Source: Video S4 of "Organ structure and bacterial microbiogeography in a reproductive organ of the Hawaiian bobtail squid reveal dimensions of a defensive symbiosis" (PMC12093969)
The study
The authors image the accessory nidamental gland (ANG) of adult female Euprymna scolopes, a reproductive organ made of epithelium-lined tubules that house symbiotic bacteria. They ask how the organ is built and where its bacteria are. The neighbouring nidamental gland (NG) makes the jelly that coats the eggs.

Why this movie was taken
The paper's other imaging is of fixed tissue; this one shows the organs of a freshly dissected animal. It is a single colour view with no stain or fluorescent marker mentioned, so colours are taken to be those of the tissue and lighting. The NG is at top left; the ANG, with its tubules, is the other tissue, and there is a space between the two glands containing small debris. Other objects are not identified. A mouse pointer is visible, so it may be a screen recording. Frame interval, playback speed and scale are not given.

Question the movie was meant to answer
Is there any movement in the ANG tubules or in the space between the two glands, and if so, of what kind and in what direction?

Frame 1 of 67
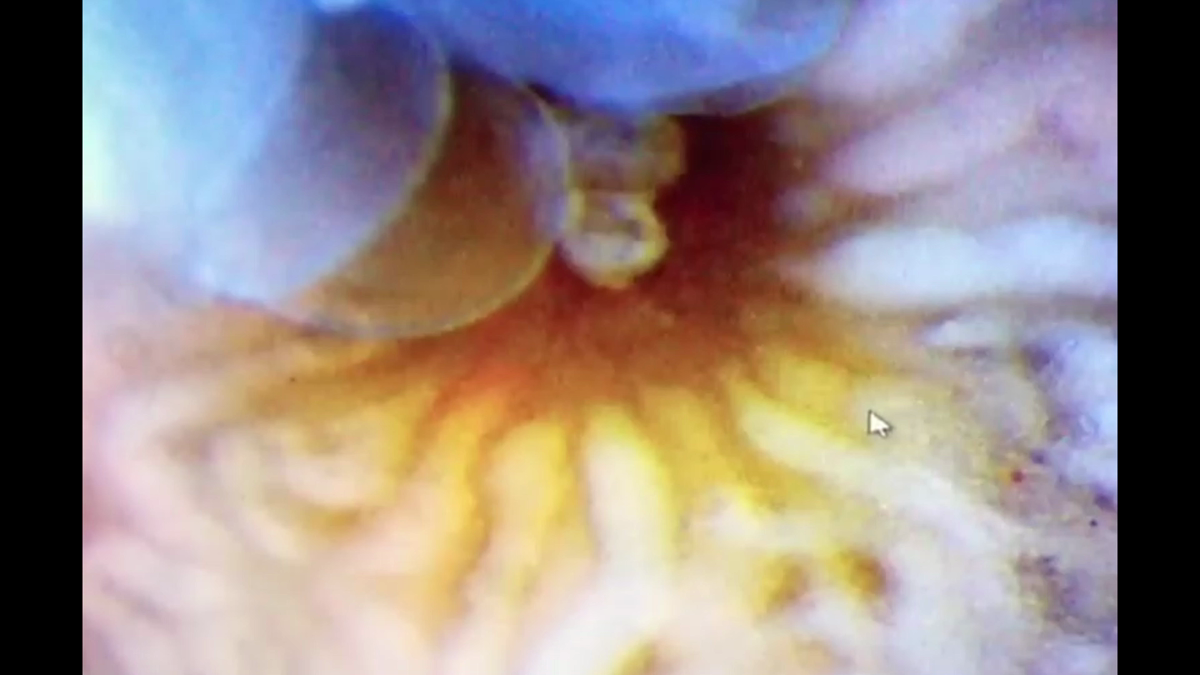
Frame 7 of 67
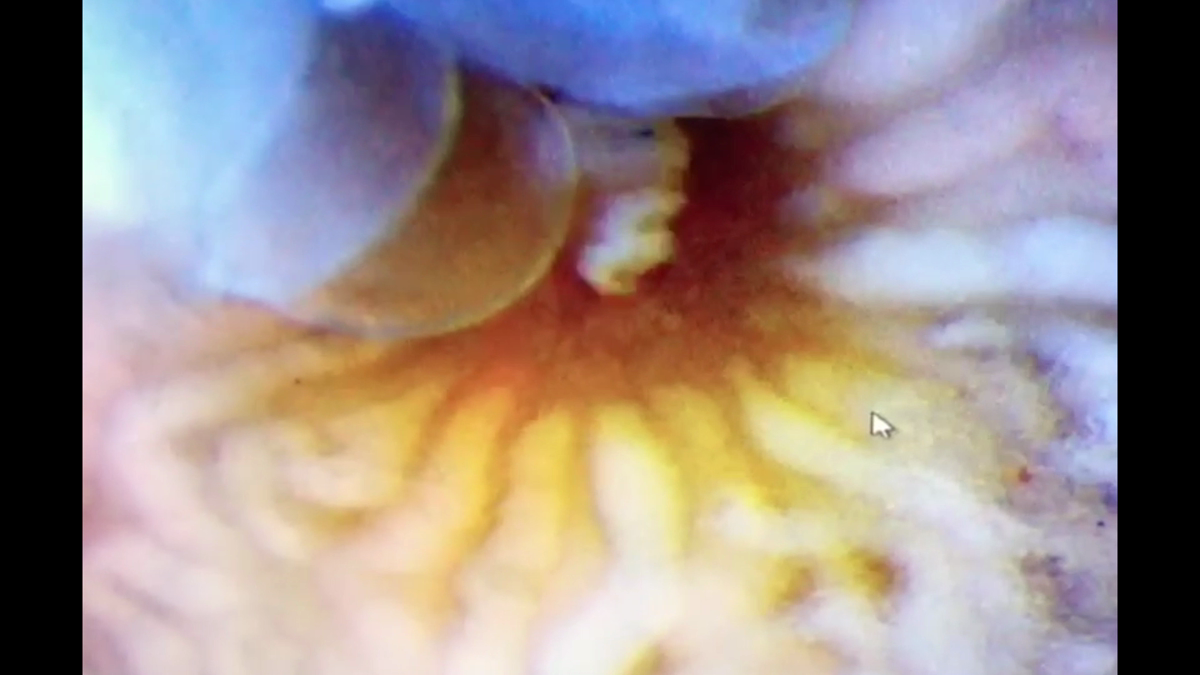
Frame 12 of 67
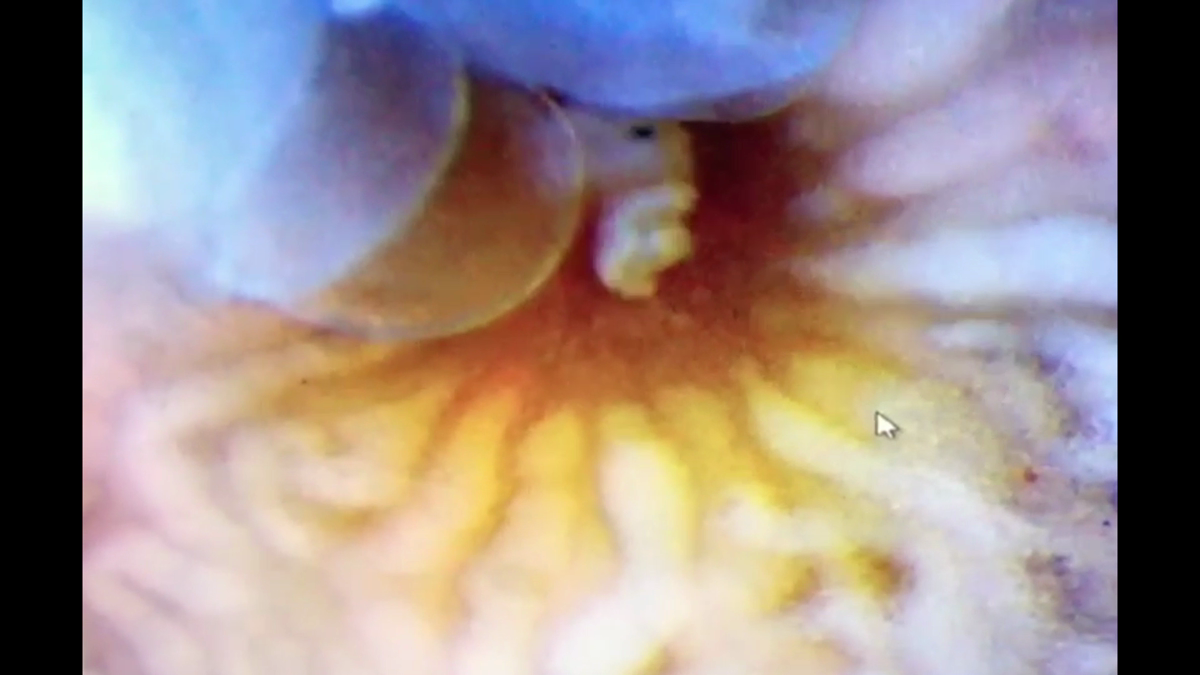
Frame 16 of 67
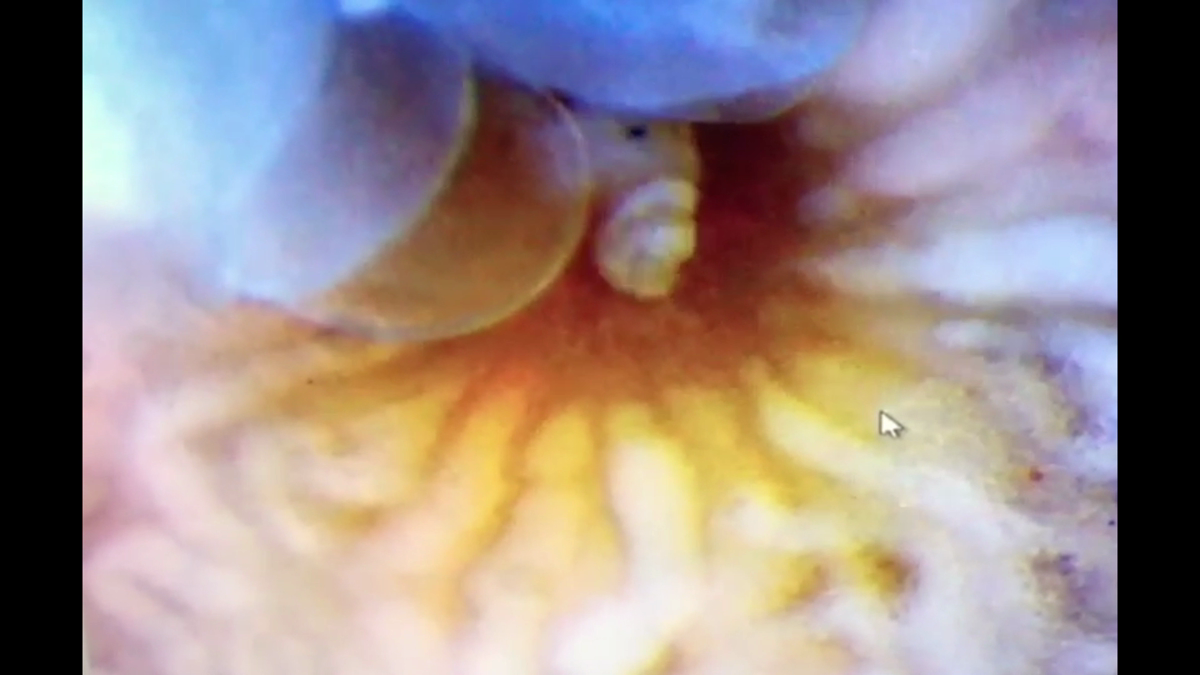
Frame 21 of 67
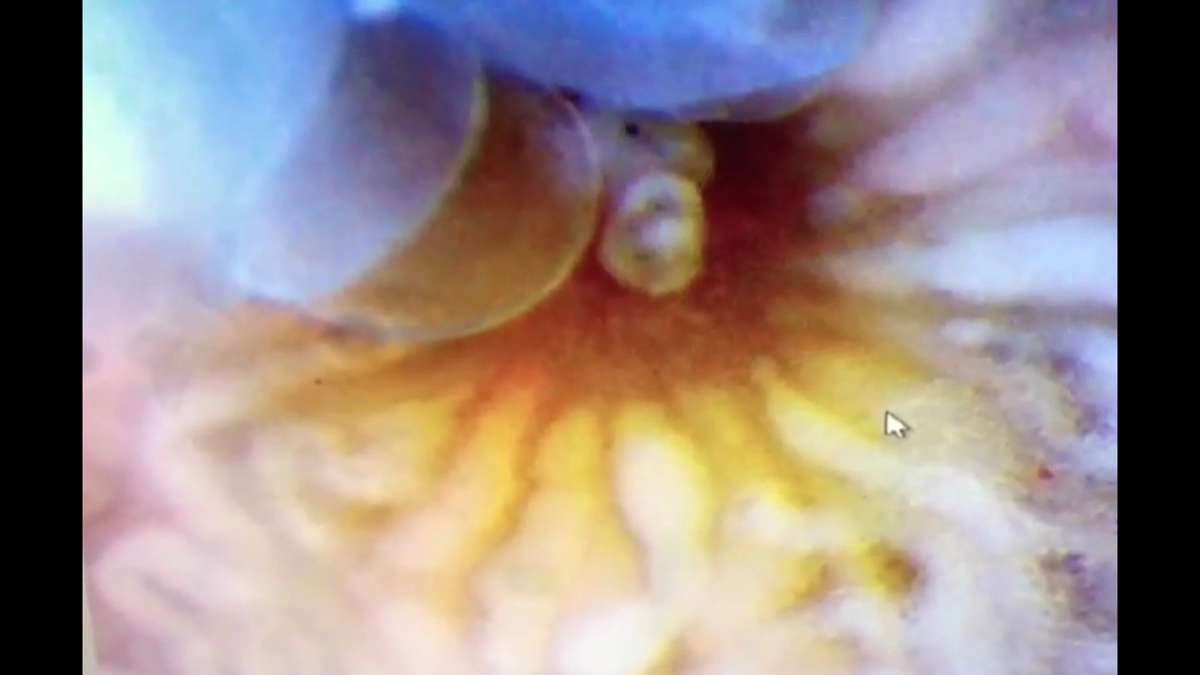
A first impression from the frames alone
Debris spins through more than one full turn without being carried away; it may be self-propelled and not a passive tracer. Frames: the clump goes from open cup (1) to knobbly edge (7-12), opposite face with a bright centre (27-29) and mirror-tilted edge (36-46), then regains the cup by 55-57 and the knobbly edge by 63-67. Opposite faces lie about half a cycle apart, so a rigid body turning one way fits well and rocking does not. The clump shifts only a little against the rounded body. Established: cilia can drive vortices, and detached pieces of ciliated epithelium can spin by their own beating. Inference: a trapped eddy in the inter-gland space could hold released symbionts near the jelly gland, but a shed ciliated fragment, or one caught against the NG, would look the same. The movie does not separate these, and the functional meaning depends on which is right.

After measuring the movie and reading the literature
Debris in squid gland space spins in place
One clump of debris beside the egg-jelly gland of one freshly dissected bobtail squid makes about one and a fifth turns in a single direction while keeping its place, but the movie cannot say whether surrounding cilia turn it or it is a ciliated scrap turning itself.

What turns the clump is untested: the bead, isolation and cilia-arrest tests cannot be run on this movie. What is seen is one clump, in one animal, making about 1.2 turns.

In Hawaiian bobtail squid, the accessory nidamental gland (ANG) houses bacteria that end up in egg jelly made by the neighbouring nidamental gland (NG). The paper proposes that tubules empty into a space between the glands, where cilia mix bacteria with jelly. In Video S4, the first reader noticed that a clump under the NG edge turns fully around without leaving, and asked whether it propels itself.

The turning is real. The movie looks like a hand-held recording of a screen: the scene sways by tens of pixels, pointer included, and 67 frames hold only about 17 distinct images. With sway removed, three successive views return in the same order 13 images later, at correlations of 0.97-0.99; between, the lowest values are 0.35-0.67. Cap and lower clump recur at the same lag. A dark dot in the cap follows a 55-frame sinusoid along an open loop, crisp while crossing right to left and faint on the way back. Played backwards, the clump sequence matches at 0.82 at best (for the cap alone the difference is small). That is rotation, not rocking. Over one turn the clump moves with the adjoining NG body to within 3 px, but differs by up to 12 px from other landmarks, and its bright centroid wobbles more.

Host cilia turning a body held beside the NG is the plainest inference, since sections show cilia on both faces. A shed ciliated fragment would look the same: human nasal explant spheroids spin about their own axis. No circulating companion specks were found, in a search that recovered 19 of 20 bright synthetic specks but at most 8 of 20 faint ones. An eddy therefore gets no support, yet is not excluded. A dish current is less likely but uncontrolled. The other movies opened show fixed tissue.

The source legend already says "small debris spinning in the inter-gland space". In what I read, the paper does not measure it, identify the debris, or consider self-propulsion. Ciliary vortices near symbiont pores are known from the juvenile light organ of this squid. This is a confirmed, already reported event, with a fair caution attached: one spinning object is weak evidence for flow.

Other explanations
1. Self-propelled shed ciliated fragment, about 0.33. For: spins with no visible surrounding flow; lobed clump and translucent cap turn together; human nasal explant spheroids spin about their own axis by their cilia. Against: no cilia resolved, identity unknown; keeping station with the NG fits an outside drive equally. Untested.
2. Bath or handling current, about 0.14. For: opened organ, fluid not controlled. Against: steady for a whole turn while staying with the NG surface; no co-moving bright specks. Untested.
3. Twist or rocking of an attached flap, about 0.02. Against: forward recurrence, open dot loop, near/far contrast difference. 1.2 turns do not strictly exclude twisting on a stalk, and keeping station with the NG would fit one.
4. Camera sway, codec or looped file, under 0.01. The sway is a shared shift or mild warp, whereas the clump shows different faces; the tubule region does not recur with the clump.

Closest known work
Nearest is the source itself, PMC12093969 (opened in passages, figures and supplement): same event, called spinning debris, with a ciliated space and a mixing model. Left as new: only the measurement (about 1.2 turns, one direction, keeping station with the NG) and the caution about self-propulsion.
PMC9632347 (opened): juvenile light organ of the same squid; cilia-generated vortices and a stagnation zone gather bacteria-sized particles near the pores. Same animal and principle; different organ and stage, and recruitment of bacteria, not release. The 2017 Nawroth study it cites could not be opened.
PMC5364668 (opened): human nasal explant spheroids spin about their own axis by their own cilia; the rotating ones are large and usually surrounded by mucus. Same motion as rival 1; different tissue and setting.
PMC12467051 (opened): engineered human ciliated spheroids travel on a surface, or rotate in 3D when embedded in gel.
PMC9972975 (opened): ciliated invaginations of the nascent ANG; the passages returned report no spinning or flow.
PMC7200650 (search abstract only): cilia-driven vortices at coral surfaces.

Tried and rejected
Whole-frame affine stabilisation left up to about 10 px residual; local template displacements were used for the final drift estimate. The first automatic dot detection jumped to wrong features and was replaced by a guided window. The first speck search missed all synthetic specks and was discarded; a relaxed version passed for bright specks only. Dense optical flow was dominated by registration error and could not show rotation or fluid flow. Rocking, looping and camera sway were tested and rejected.

